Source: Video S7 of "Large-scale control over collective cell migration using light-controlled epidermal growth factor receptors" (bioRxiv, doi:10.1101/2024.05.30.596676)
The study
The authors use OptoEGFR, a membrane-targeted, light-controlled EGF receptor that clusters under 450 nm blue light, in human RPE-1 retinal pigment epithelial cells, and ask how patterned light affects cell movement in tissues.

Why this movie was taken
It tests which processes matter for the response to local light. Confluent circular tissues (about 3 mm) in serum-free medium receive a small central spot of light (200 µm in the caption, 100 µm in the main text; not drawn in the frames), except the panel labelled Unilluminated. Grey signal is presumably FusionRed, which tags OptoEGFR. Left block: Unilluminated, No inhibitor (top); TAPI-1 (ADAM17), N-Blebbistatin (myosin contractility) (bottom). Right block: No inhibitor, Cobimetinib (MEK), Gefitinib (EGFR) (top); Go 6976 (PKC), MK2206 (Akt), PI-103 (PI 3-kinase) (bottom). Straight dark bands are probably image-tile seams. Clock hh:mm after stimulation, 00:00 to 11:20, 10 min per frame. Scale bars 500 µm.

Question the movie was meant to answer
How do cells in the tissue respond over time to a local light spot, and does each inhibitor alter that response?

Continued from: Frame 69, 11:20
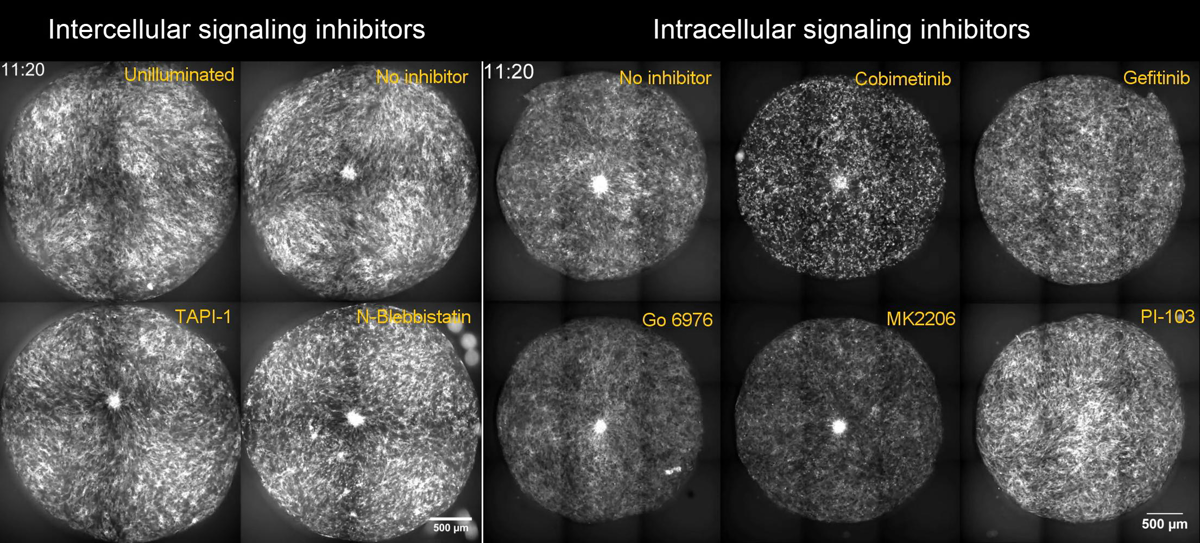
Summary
Clustering OptoEGFR with blue light should activate EGFR kinase without ligand, and the lit cells then gather neighbours into a dense central cluster about 200 µm wide. At 00:00 the resting monolayers show no light-specific focus. By 01:30 the central signal has risen 20–45% over its surround in all seven tissues that will respond: both uninhibited discs, TAPI-1, blebbistatin, cobimetinib, Go 6976 and MK2206. It is obvious early in the intracellular set and hidden longer by seams in the intercellular set. In the same first hour, cells 100–200 µm away drift inward by 2–8 µm, so receptor brightening alone is unlikely, although single cells cannot be tracked. Drift fades beyond about 300–450 µm. Radial streaks of elongated cells strengthen around TAPI-1 until about 06:20–07:50. The uninhibited intercellular and TAPI-1 foci brighten throughout; the others slow or saturate. All persist to 11:20. Gefitinib, PI-103 and unilluminated tissues form no compact focus and show no sustained inward drift.

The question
The movie answers this largely. Cells gather at the spot over hours and stay there: compare 00:00 with 01:30, 04:50, 09:20 and 11:20. Accumulation survives TAPI-1, blebbistatin, cobimetinib, Go 6976 and MK2206, so ADAM17, strong myosin contraction, MEK, PKC and Akt seem dispensable, if each drug worked. Gefitinib and PI-103 block it, implicating EGFR kinase activity and probably PI 3-kinase, although PI-103 also inhibits mTOR (PMC5542187). PI-103's bright centre could hide some brightening, but the missing inward drift does not depend on brightness. Cobimetinib's patch is granular and stalls between about 04:10 and 06:20, so MEK may contribute, or cell health may. One tissue per condition, saturated foci, seams and an undrawn spot prevent ranking of the partial effects.

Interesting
1. Blebbistatin-treated cells start gathering as early as their control but then gain about twice as fast, reaching a bright focus by 04:50. Lower tension may let neighbours yield more easily. Confidence is low, since the two uninhibited tissues also differ in pace, and ordinary blebbistatin is inactivated by blue light whereas its para-nitro form is stable (PMC4886532). Replicates with tracked cell speeds, a confirmed photostable form and a ROCK inhibitor would test it.

2. Cobimetinib-treated cells become speckled across the whole disc, far from the spot. Bright dots appear from about 02:00, become widespread by 03:20 and multiply until about 09:20, and inward drift falls near zero after about 03:00. Basal MEK–Erk signalling may maintain spreading, adhesion or survival; the study's text reports substantial death over 24 h with this drug. The change is clear, but the movie does not separate rounding from death. Unlit cobimetinib tissues with membrane, actin and death markers would.

3. Gathering slows without reversing: inward drift around most foci falls from 2–8 to about 0–2 µm per hour by the end, while the less saturated foci still brighten. Neighbours may be stretched until tension or crowding limits entry, or signalling may adapt. Confidence is moderate for the slowing, because saturation hides part of it, and low for the cause. Nuclear tracking, traction microscopy, an Erk or PIP3 reporter, and switching the light off could distinguish them.

